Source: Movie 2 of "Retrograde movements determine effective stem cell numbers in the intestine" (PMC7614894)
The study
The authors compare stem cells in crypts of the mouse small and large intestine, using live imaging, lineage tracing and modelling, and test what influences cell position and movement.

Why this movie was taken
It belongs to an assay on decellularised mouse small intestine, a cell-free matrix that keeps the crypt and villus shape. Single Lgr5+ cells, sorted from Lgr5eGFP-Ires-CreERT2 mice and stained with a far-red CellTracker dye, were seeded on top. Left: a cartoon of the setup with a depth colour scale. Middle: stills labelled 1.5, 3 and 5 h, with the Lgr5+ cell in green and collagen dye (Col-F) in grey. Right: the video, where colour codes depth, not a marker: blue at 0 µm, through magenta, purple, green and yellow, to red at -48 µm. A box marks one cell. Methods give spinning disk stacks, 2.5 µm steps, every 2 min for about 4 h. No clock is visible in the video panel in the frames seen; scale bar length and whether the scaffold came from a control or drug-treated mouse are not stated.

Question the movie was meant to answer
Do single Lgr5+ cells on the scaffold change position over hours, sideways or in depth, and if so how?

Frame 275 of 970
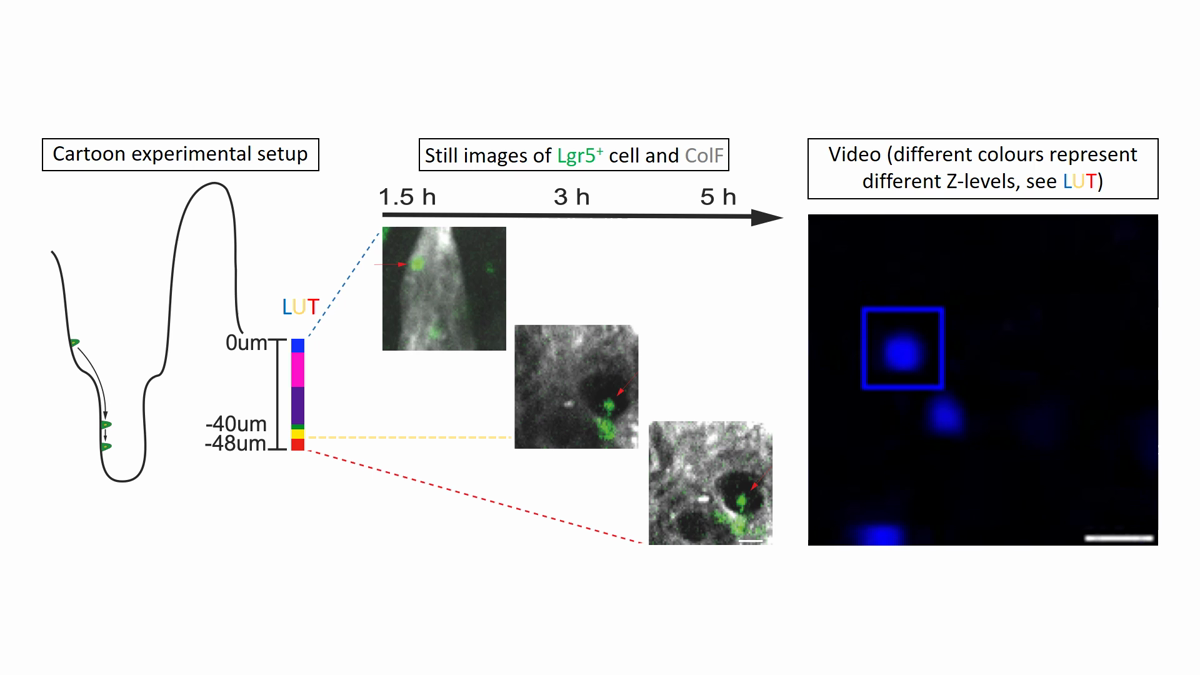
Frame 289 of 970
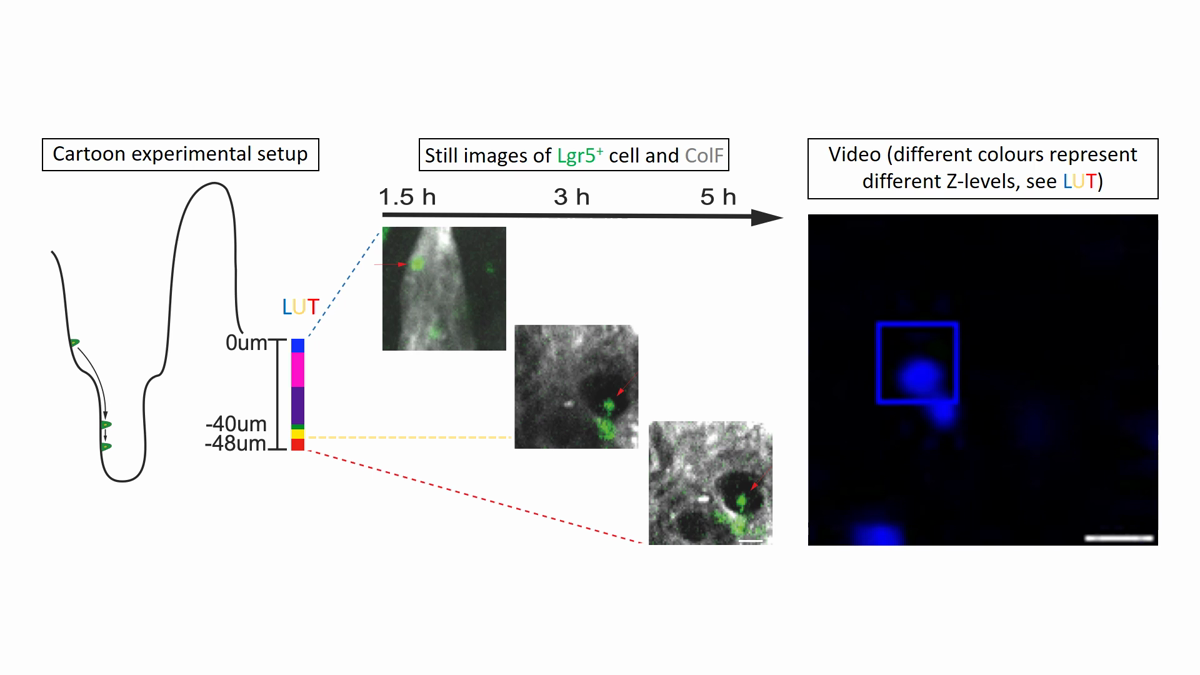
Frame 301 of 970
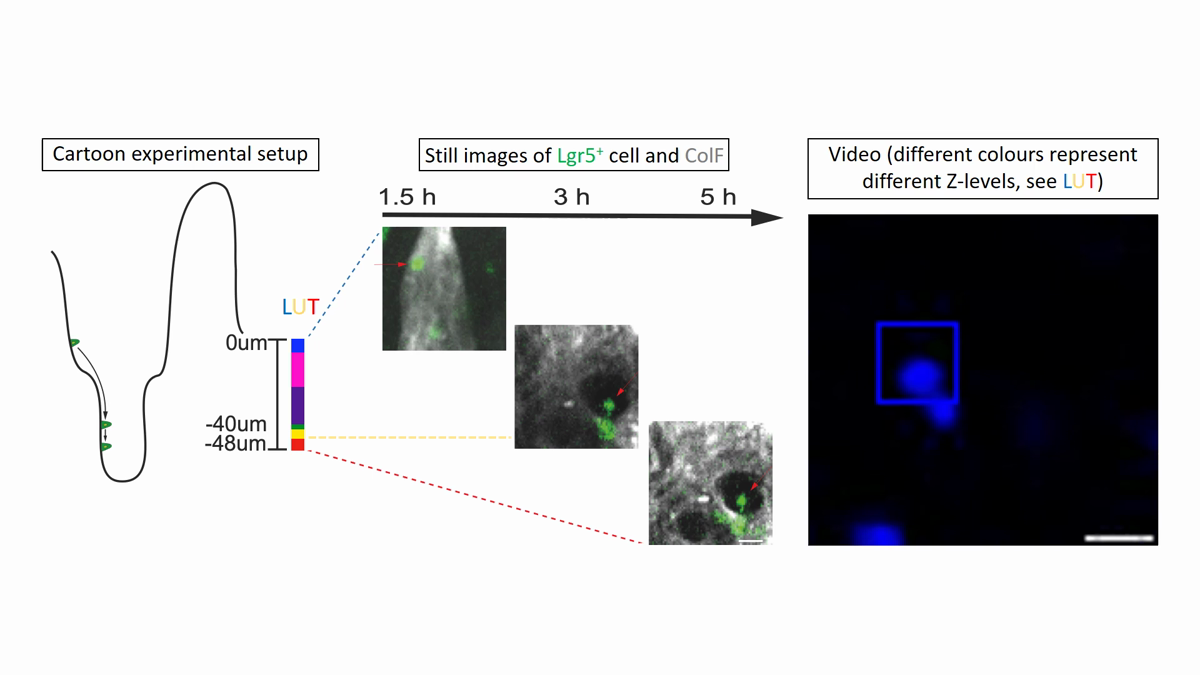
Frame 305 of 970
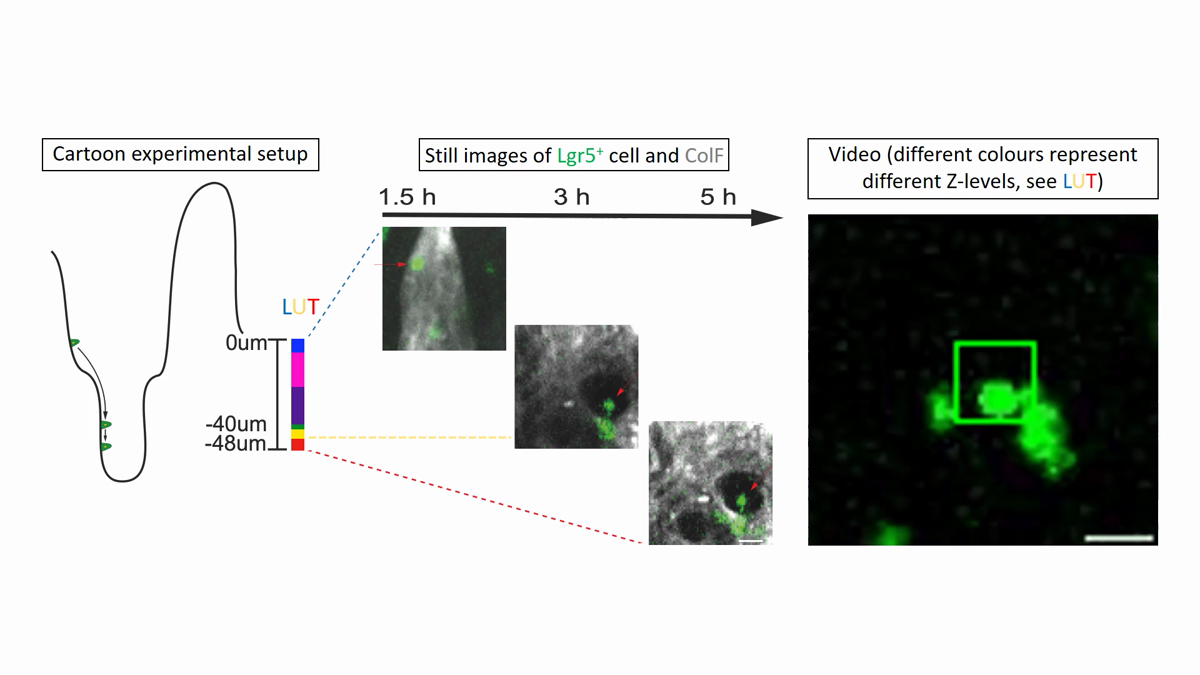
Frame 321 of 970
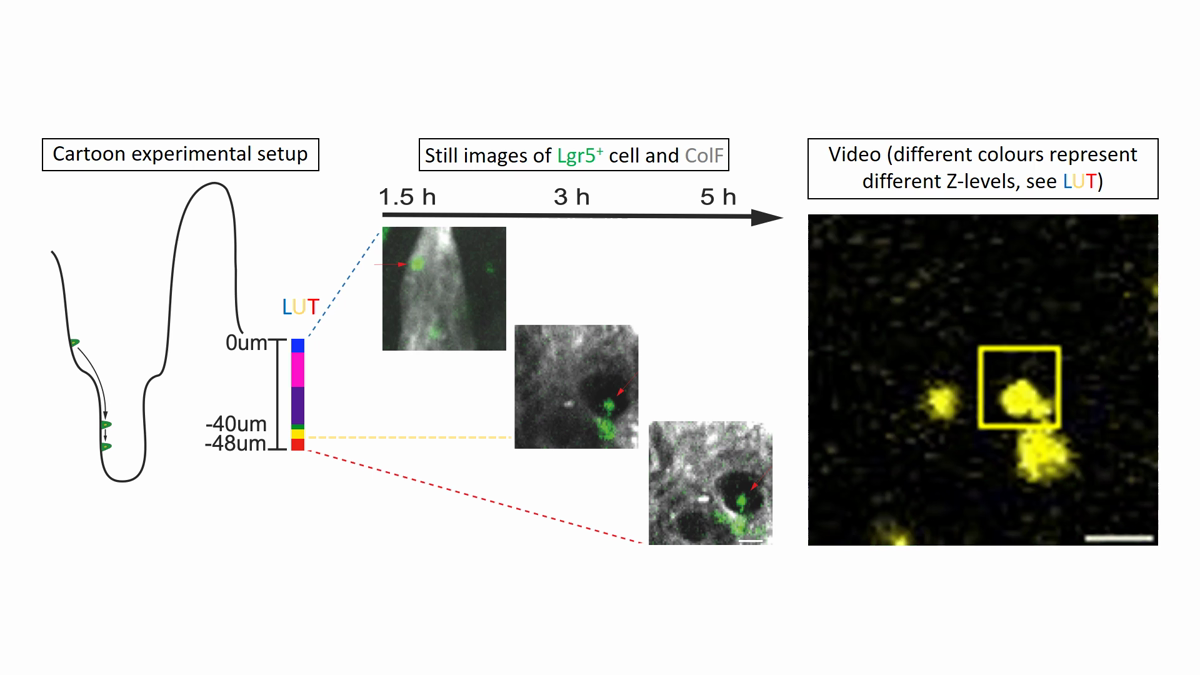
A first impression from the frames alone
About 40 µm of descent with no intermediate level: too fast for crawling, so a fall, missing time points or a change of cell. Seen: at frame 301 the boxed cell is at the 0 µm level. At frame 305 it is at the band near -40 µm and about two cell diameters to the side. The magenta and purple bands, most of the depth scale, do not appear in the frames seen. The other signals keep their lateral places: a small cell lies where the central neighbour was, the margin cell stays near the margin, and the mass lies where a haze already was. Inference: if the 60 held time points span about 4 h, the drop takes about one time point (~4 min). Placing frame 47 at 1.5 h then puts frame 321 close to 3 h, which leaves little room for a long hidden gap. Established knowledge: that is far faster than typical crawling of epithelial cells on matrix. The event central to the question could therefore be detachment and falling, omitted slices or times, or the box passing to another cell.

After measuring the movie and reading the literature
Stem cell's descent is one unexplained jump
In the one movie meant to show a stem cell moving down into a crypt, the whole drop happens between two neighbouring images, so crawling cannot be told from a fall, a gap in the film or a misleading depth label.

The question was whether a single Lgr5+ cell on a cell-free intestinal scaffold moves down into a crypt, and how. This report concerns one jump by one cell in one movie. The tests that would settle its cause (raw stacks, image times, beads, fixed cells, inverted scaffold) could not be run.

The movie is 60 images, each held about 15 frames: 20 at villus level, one green, 13 yellow, 26 red (1, 37). Magenta and purple, most of the depth scale, never appear in the decoded frames (24). The first reader's observation is right.

The boxed cell shifts 84 px in that step, over two cell diameters; the other 58 steps have a maximum of 31 px (24). Its old place goes dark while two other cells stay within 5-6 px. The landing place was as dark as empty ground in the four images before, although the same measurement sees the deep mass beside it (37). A change of cell is therefore not favoured, but a small, faint deep cell is not excluded.

The strongest evidence against a plain 40 µm fall comes from those same two cells. Both are compact at both levels and at the same XY, and chance overlap is very unlikely (24, 30, 37). Either they went down as well, or blur and labelling make the real depth step smaller. Only x-y drift was corrected (23). The stills do change from villus to crypt (12), so some change of level occurred.

Time is the other weak point. Spread over the labelled hours, images are about 4 min apart, and 40 µm would need 10 µm/min, above the highest Matrigel track mean (9, 37). At the stated 2 min, 60 images cover only two hours, so time may be missing; automatic still-matching did not settle this (19). The neighbour's small step argues only weakly against a long gap (37). The sideways part alone, about 6 µm/min, would not be exceptional.

A loose cell would sink 40 µm in seconds (25, calculated with assumed density). With growing steps beforehand and arrest against a mass afterwards (24, 35), a slip or fall leads at about 40%; missing time has 25%, a misleading depth label 20%, a change of cell 10%, and fast crawling 5%.

The paper presents this movie with averages of unsigned step length (10, 23, 26). Nothing here tests its group result: LGK974 scaffolds gave lower crypt Z motility (26), which settling alone would not obviously predict. The claim kept is narrow: this example does not show active downward crawling. No printed discussion of it was found in nine searches; settling into wells is familiar (34, abstract only).

Deciding test: raw 2.5 µm stacks around images 20-21, following all four objects in 3D with collagen as reference.

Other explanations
1) Missing or unequal time points, about 25%. For: levels skipped; display gain differs between segments; 60 images at the stated 2 min cover 2 h while labels run 1.5-5 h. Against: even spacing of about 3.6-4 min fits the labels and puts 3 h in the yellow segment; the neighbour's step at the switch is 5 px after 8-13 px steps (37), so no long gap is evident, though a resting cell would look the same.
2) Depth label or displayed plane misleading, with a real sideways move of less depth, about 20%. For: 2 of 2 other cells persist at both levels; only x-y drift was corrected (23); a 10x/0.5 objective has long axial blur (established knowledge). Against: the 3 h still shows a crypt, the 1.5 h still a villus (12); a rigid shift cannot move one cell 84 px and two others 5-6 px.
3) Box passed to another cell, about 10%. For: an adjacent mass changes shape; one step only. Against: old cell gone while dimmer neighbours remain; landing site dark before (37). A small deep cell could be too faint to show, so not excluded.
4) Fast active crawl, or pull by the mass, about 5%. For: growing steps; ends touching the mass. Against: needed speed if labels hold; no elongation seen.

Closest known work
Nearest opened: PMC7614894 (the source), same movie, read as raised Z motility in crypts. Left as new: only that this example contains a one-step, unresolved descent.
PMC4022101 (opened at keyword passages): rat decellularised bowel keeping crypts and villi, seeded with amniotic stem cells allowed 2 h to adhere; similar scaffold, no live tracking of descent in the passages read.
PMC10079262 (opened at keyword passages): imaging artefacts and tracking errors bias migration statistics; general warning, different assay.
PMC7518267 (abstract only, a lead): seeding of closed microwells relies on gravitational sedimentation.
Nine searches (16, 17, 20, 21, 22, 27, 28, 31, 34) listed no report of passive settling on intestinal scaffolds.

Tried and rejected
Automatic matching of stills to video images was weak (best r 0.24-0.28, 19) and its best matches were red images for the 3 h still and image 17 for the 1.5 h still, which does not support my even-spacing anchors; those rest on labels and the visual layout. First box and blob detectors caught labels or borders (5, 11); replaced by a box search (19). Half-maximum areas of touching cells merged with the box (29), discarded. Rigid stage or focus shift alone rejected, since cells move unequally. The left-hand cell of the yellow images is not evident in the 3 h still (12, 35), unresolved. In my first draft yellow images were given as 14 (they are 13) and searches as ten (they were nine).

